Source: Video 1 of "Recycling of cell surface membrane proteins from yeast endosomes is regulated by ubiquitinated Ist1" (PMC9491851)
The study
The authors follow nutrient transporters and other surface proteins in living Saccharomyces cerevisiae, changing the medium during imaging, to test which routes they take inside the cell.

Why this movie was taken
To follow Mup1 (methionine transporter) that started at the cell surface. Mup1 is tagged with mEos, which changes from green to red emission under 405-nm light. A chosen surface region was converted with three 405-nm pulses, then cells received 2 µg/ml methionine for 30 s followed by methionine-free medium. Three stacked panels: unconverted Mup1-mEos (green, top), converted Mup1-mEos (magenta, middle), merge (bottom). The last frame reads 67.5 min; the first shows no clock. It is unclear exactly how long the printed word "Methionine" marks the pulse. No scale bar is visible.

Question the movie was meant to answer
Where in the cell is the converted Mup1 found over time, before and after the brief methionine exposure?

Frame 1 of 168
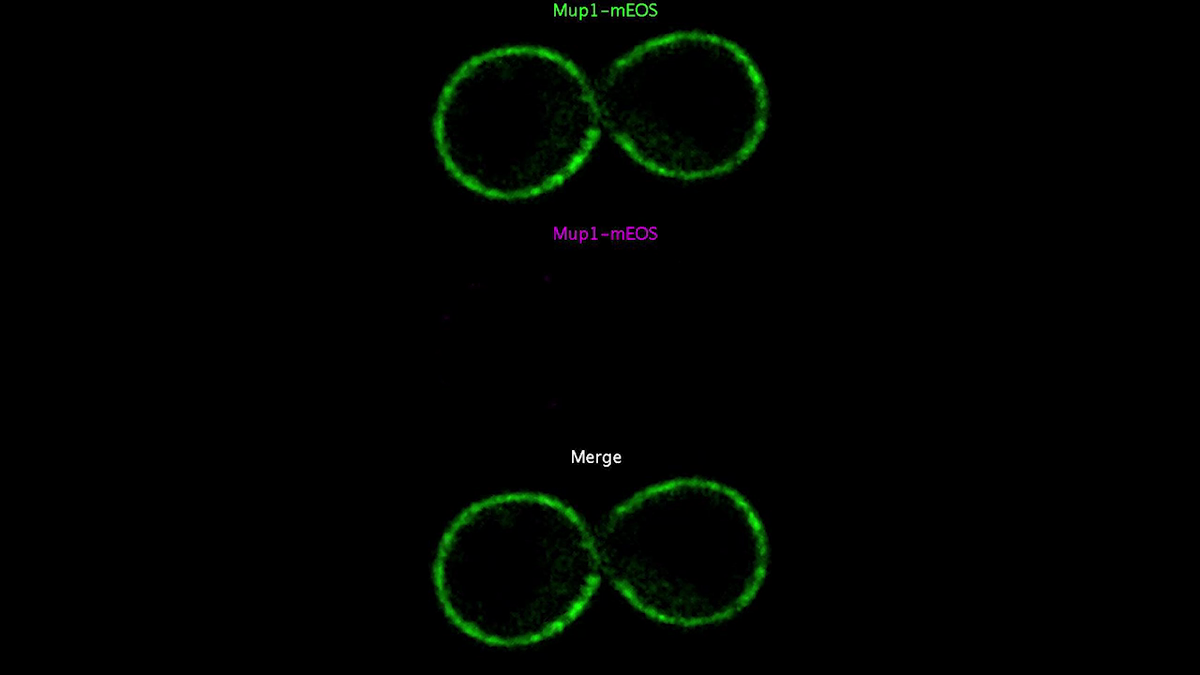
Two budding yeast cells, touching at a narrow junction and possibly a large-budded mother-daughter pair, are holding their methionine transporter Mup1 at the plasma membrane, ready to import methionine. Unconverted Mup1-mEos outlines both cells almost continuously, and no bright internal spots suggest endosomes loaded with it. The signal is uneven along the membrane, with denser stretches; in other work Mup1 concentrates in eisosome-associated domains when methionine is scarce, but no domain marker is present here. It is weaker where the cells meet. The large dark interiors are probably mostly vacuole, with faint haze in the surrounding cytoplasm that could be a little internal Mup1 or background.

From other work, incoming methionine changes Mup1's conformation, allowing the adaptor Art1 to recruit the ubiquitin ligase Rsp5. Ubiquitinated Mup1 is then endocytosed and can be sorted by ESCRT complexes into the vacuole for degradation; internalised protein might instead recycle to the surface.

Photoconversion can separate these fates. Because it is irreversible, it marks a cohort that began at the surface, so later converted signal there cannot be newly made Mup1. The converted channel is essentially empty, so this frame appears to precede conversion and gives the baseline, with no sign of a methionine response.

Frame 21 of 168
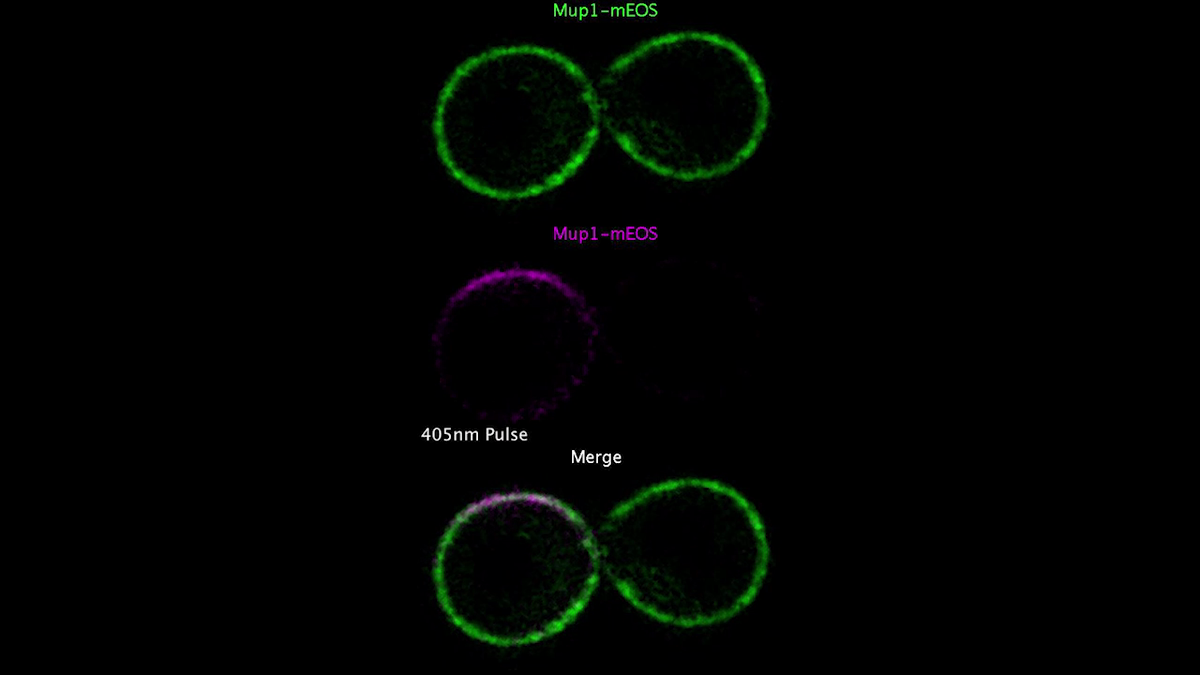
Mup1 stays on the surface of both cells while methionine is still absent, and one patch of it has now been tagged for tracking. Up to the pulse, unconverted Mup1-mEos holds its continuous outline with no bright internal spots, so any uptake and return in this period is too slight or too dispersed to see here. The 405-nm light has then converted Mup1 along one arc of one cell's plasma membrane, more than tenfold above that membrane's earlier converted signal. Conversion is partial, since unconverted Mup1 remains in the same arc.

Weak converted signal also surrounds the rest of that cell, while its neighbour has almost none. Most of this faint rim predates the pulse. Bleed-through alone is a poor explanation, because the neighbour carries nearly as much unconverted Mup1 without a comparable rim; low-level conversion confined to the tagged cell fits better. The small extra after the pulse is probably scattered 405-nm light. Lateral spread is possible, but transporters in the yeast plasma membrane diffuse very slowly [PMC5799302], and the arc remains distinct.

No converted spots are evident inside, so the cohort starts essentially at the surface, before any visible methionine response.

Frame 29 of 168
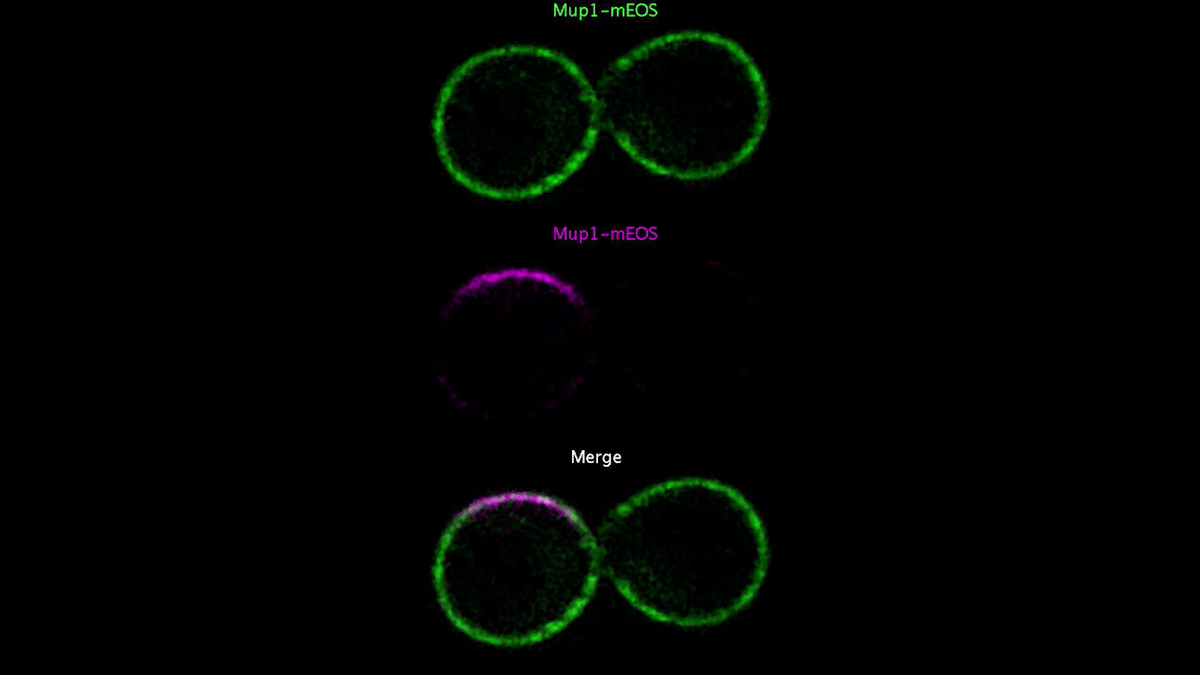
Mup1 is still held at the plasma membrane, and the further 405-nm light has enlarged the tagged cohort without moving it. Converted Mup1 rises by about a third over the same arc, in shrinking steps, while unconverted Mup1 there dims slightly, as expected if molecules are switching form in place rather than being delivered or removed. The pulse label is gone by the end, so this completes the first of the three planned exposures.

The arc keeps its position and fairly sharp shoulders, and the rest of the rim does not fill in. That fits slow lateral movement of Mup1, although the interval may be too short to show spread. The faint rim also fails to build as the exposure continues, so scattered light adds little to it.

Faint converted specks lie just inside the arc, but none forms a distinct, persistent spot, so they are not good evidence of endocytosis. The neighbour remains almost untagged, and neither cell shows a methionine response.

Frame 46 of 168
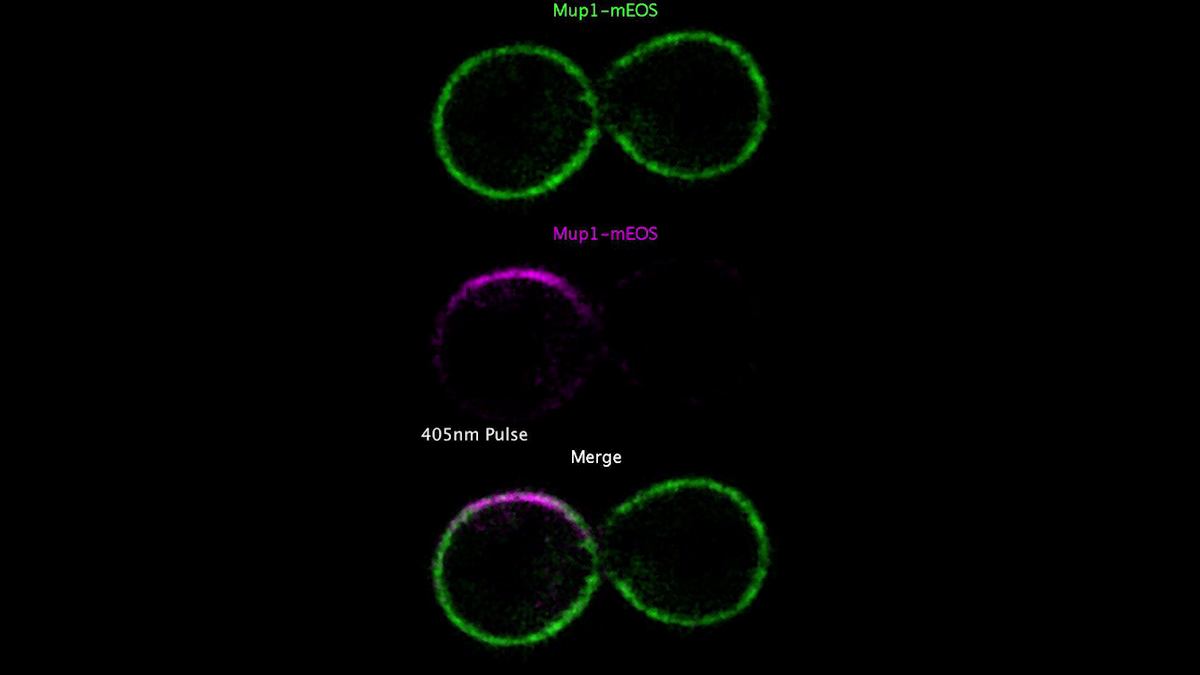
Mup1 remains at the plasma membrane without methionine, and the tagged cohort holds its place. Between exposures the arc dims by about a tenth, but it keeps roughly 65% of the cell's converted rim signal and the same width, so lateral spread, or uptake followed by return elsewhere, is too small to measure here. Its edges look softer at some time points, within the range of the flicker.

A second 405-nm pulse then brightens the arc by more than a third in one step, so converted Mup1 rises by switching in place, not by delivery.

Faint converted haze lies beneath the arc and, as the pulse begins, appears in the probable cytoplasm near the neighbouring cell. Its sudden appearance with the light makes direct conversion, or stray light on out-of-focus membrane, more likely than transport. The sharpest speck beneath the arc shows at a single time point just before the pulse, so it does not establish an endosome. The neighbour stays almost untagged, arguing against appreciable exchange of Mup1 between the cells.

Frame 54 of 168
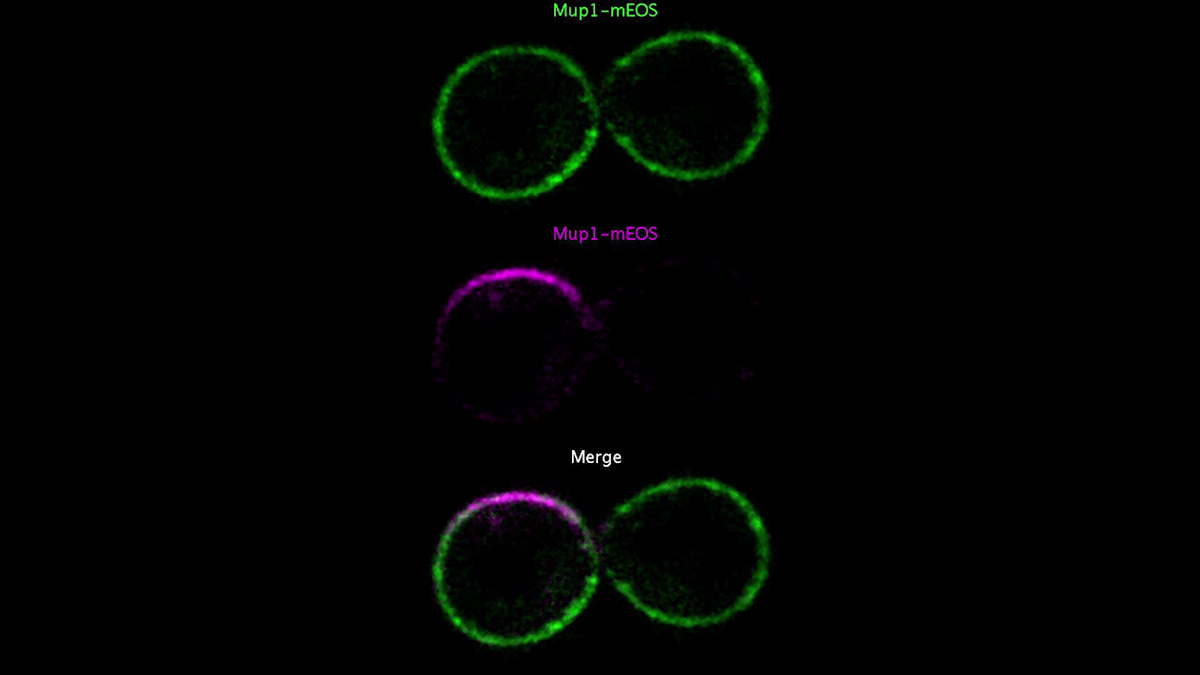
The cell keeps its tagged Mup1 in place at the plasma membrane as this 405-nm exposure ends, still with no methionine response. Converted Mup1 is somewhat stronger and more continuous along the arc than at the start of the interval, while unconverted Mup1 there has thinned, again fitting conversion in place. Both forms now overlap along the flanks, especially toward the neighbouring cell, consistent with slow lateral mixing, although light reaching the edge of the target region would look the same. The far side of the membrane has not filled in.

A faint converted cluster lies just beneath the arc, slightly more compact than the earlier haze. It could be an early endosome carrying Mup1 taken up constitutively, but it is barely above the surrounding speckle and has no clear unconverted counterpart, so it needs to persist before it counts as uptake. The neighbour remains almost untagged.

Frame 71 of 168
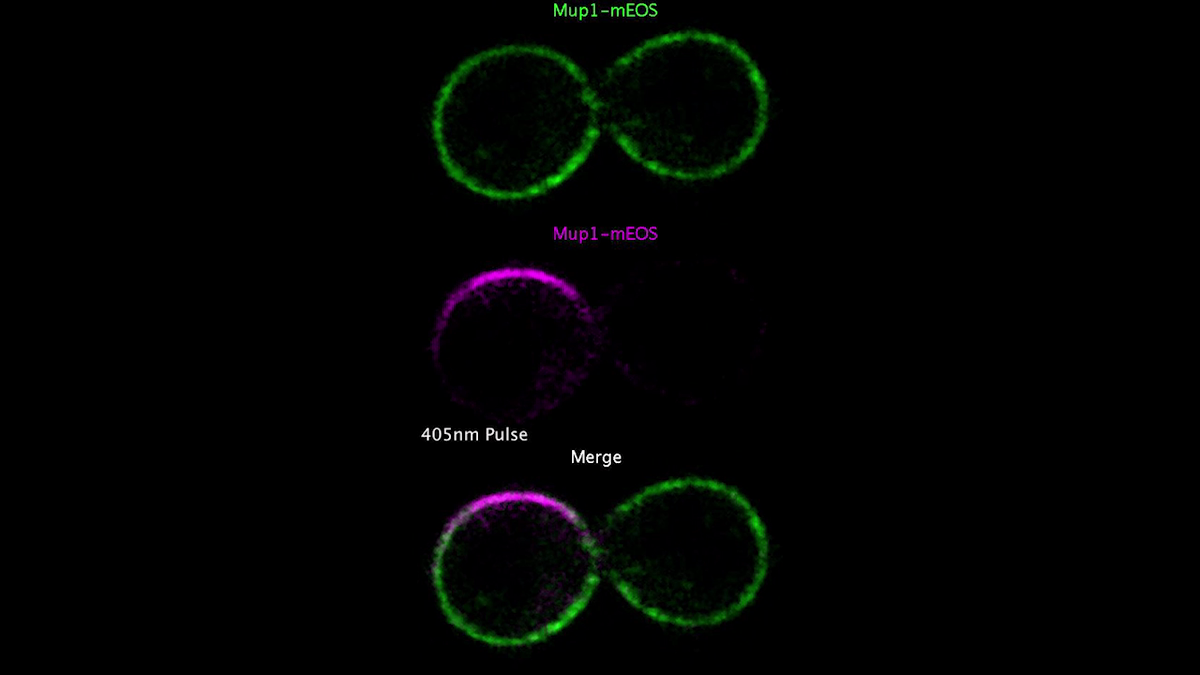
Mup1 remains at the plasma membrane without methionine, and the tagged cohort stays on its arc with little measurable spread between light exposures. Converted Mup1 keeps about 63% of the rim's converted signal within the arc throughout, and the flanks, where both forms overlap, do not widen. Slow lateral mixing may be under way but is too small to separate from flicker. The far membrane shows a faint converted rim at times, strongest where unconverted Mup1 is also dense, so it does not count as redistribution. A third 405-nm pulse then strengthens the arc in one step, again by conversion in place; with three pulses planned, this should be the last.

The patch beneath the arc stays in the same place through this interval but is diffuse and does not grow between pulses. A fixed patch that does not accumulate looks less like a filling endosome than like converted signal from a cytoplasmic pocket or from membrane above and below the focal plane. Converted haze also jumps in the probable cytoplasm on the side toward the neighbour as the pulse begins, sparing the presumed vacuole; so abrupt a rise points to the light rather than to uptake. The neighbour stays almost untagged.

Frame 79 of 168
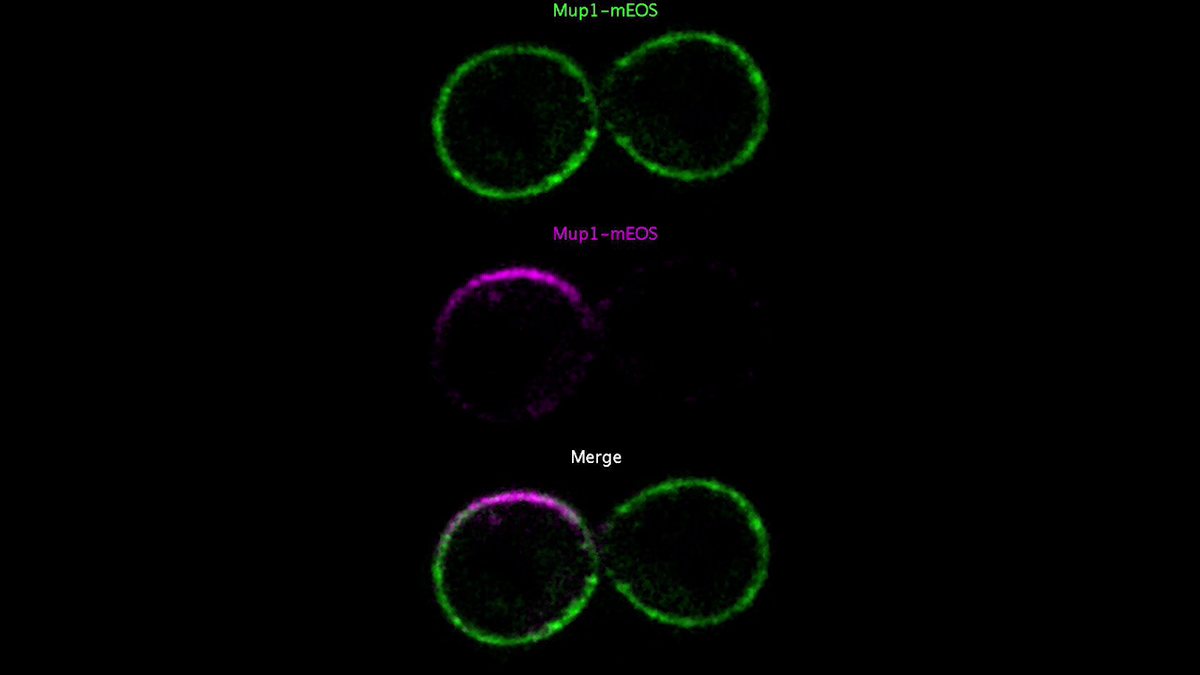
Mup1 stays at the plasma membrane as the third pulse ends, and the cell now carries what is probably its finished tagged cohort into the methionine-free period that follows. Converted Mup1 is slightly weaker than at the start of this interval, so the last exposure has added little lasting signal, and it still peaks on the same arc. It grades into unconverted Mup1 on both flanks, as slow lateral mixing or the edge of the light would give, but this overlap has not widened.

The faint converted patch just beneath the arc holds the same place and is somewhat more compact late in the interval. An endosome carrying surface-derived Mup1 without methionine remains possible. However, the 405-nm light could also have converted an internal Mup1 pool lying there, or the signal could come from out-of-focus membrane, so the patch does not prove uptake. The haze in the probable cytoplasm near the neighbour has roughly halved, arguing against steady internal accumulation. The neighbour remains almost untagged.

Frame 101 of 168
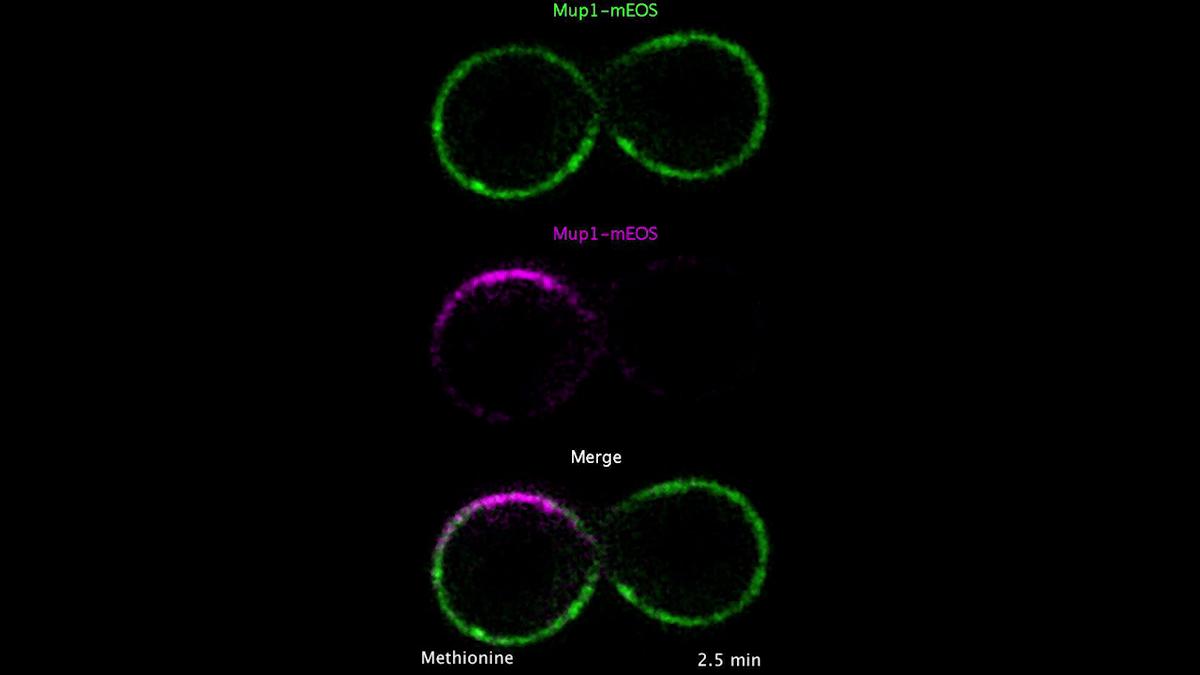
Mup1 remains mostly at the plasma membrane as methionine exposure is marked, so neither cell yet shows clear internalisation. Before the label appears, the converted cohort does not measurably change: the arc keeps about 63% of the rim's converted signal and the same width. By 2.5 min it still peaks on its original arc but looks patchier, weaker toward the neighbour and stronger down the opposite flank. Because this happens in one step, together with the loss of several dense membrane stretches that had been stable since the start, a small shift of the cell or focal plane during the medium change is a better explanation than lateral mixing.

Unconverted Mup1 also looks patchier, with a new dense spot on the far side of the tagged cell and another beside the junction in its neighbour. These may be Mup1 regrouping within the membrane, gathering at nascent endocytic sites or newly in focus; their position on the rim does not show that they have been internalised.

The diffuse converted patch beneath the arc stays in place without growing. Methionine may already have begun Art1–Rsp5-dependent ubiquitination, but that step is invisible here.

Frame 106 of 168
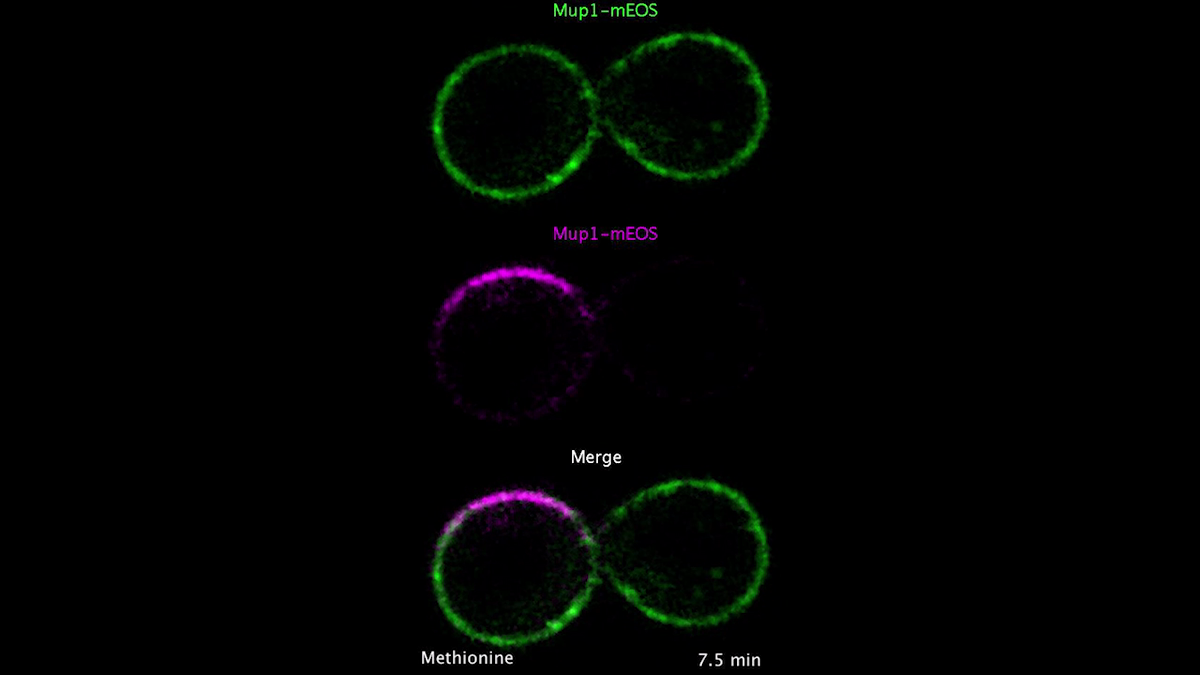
The neighbouring cell may be starting to internalise Mup1, while most Mup1 in both cells is still at the plasma membrane. By 7.5 min a faint unconverted spot, with a weaker one nearby, lies well inside the neighbour. Early endosomes receiving ubiquitinated Mup1 would fit, but flecks nearly as strong appeared in its cytoplasm before methionine, and unconverted signal cannot exclude newly made Mup1 in the Golgi, so the spots must persist to count.

In the tagged cell, one dense spot on the far membrane disappears by 5 min, while a pair nearer the junction brightens, and one of these bulges slightly inward by 7.5 min. Both members of this pair mark sites that were already dense before methionine, so they are better read as long-lived membrane domains than as newly formed endocytic sites. The neighbour's junctional patch also fades.

The converted cohort still holds its arc, again smoother, so its earlier patchiness was probably focus or noise. Beneath it is only haze. The methionine label outlasts the 30 s pulse, so it does not show that methionine is still present.

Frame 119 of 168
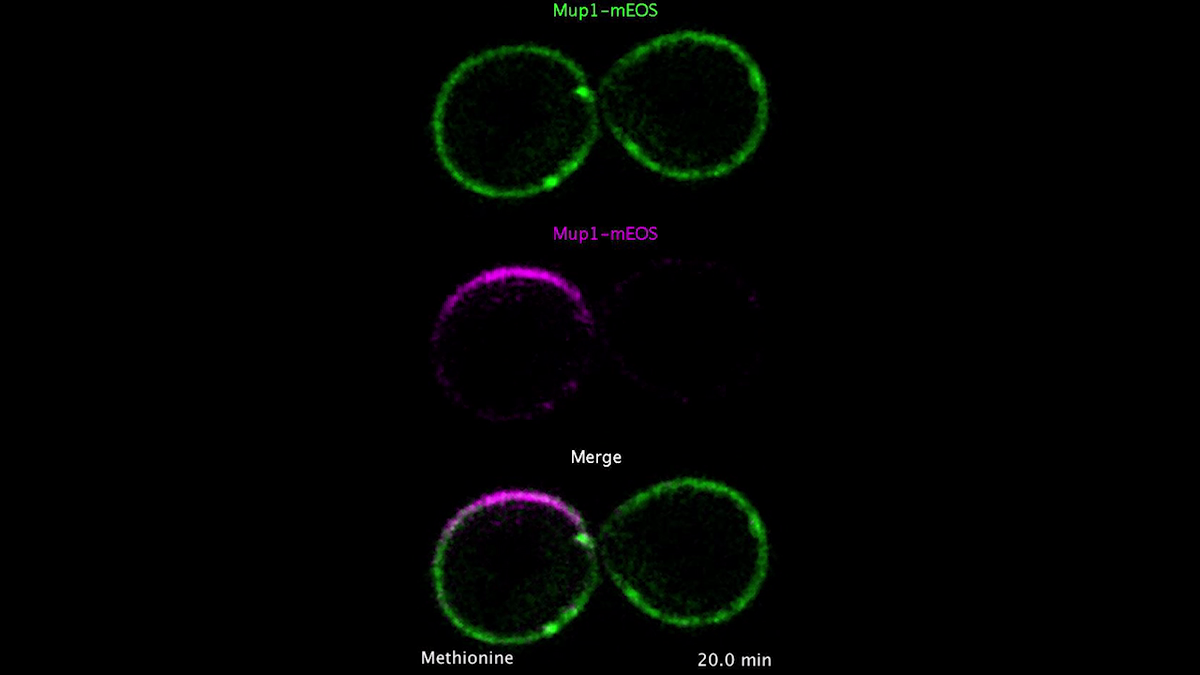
The tagged cell may be starting to internalise Mup1, while most Mup1 stays on the plasma membrane. At 17.5 min a small converted spot, with a faint unconverted counterpart, lies clear of the rim opposite the arc. It is the best candidate yet for an endosome carrying surface-derived Mup1, but it is gone by 20 min. By then a new unconverted spot near the junction has brightened sharply and protrudes inward, as an endosome just beneath the membrane would, though a dense membrane patch remains possible.

Of the pair of dense sites on the far membrane, one becomes dominant by 15 min and brightens further. Both sites predate methionine and hold their positions, so they look like long-lived Mup1-rich domains rather than the start of endocytosis. Weak converted signal coincides with them at 20 min; it could be tagged Mup1 or bleed-through.

The arc persists but its flank reaches further toward the junction. Lateral spread or local return would fit, although unconverted Mup1 also strengthens there, so a change of cell shape or focus may contribute. The neighbour's internal spots fade after 10 min, weakening my suggestion that it was internalising Mup1.

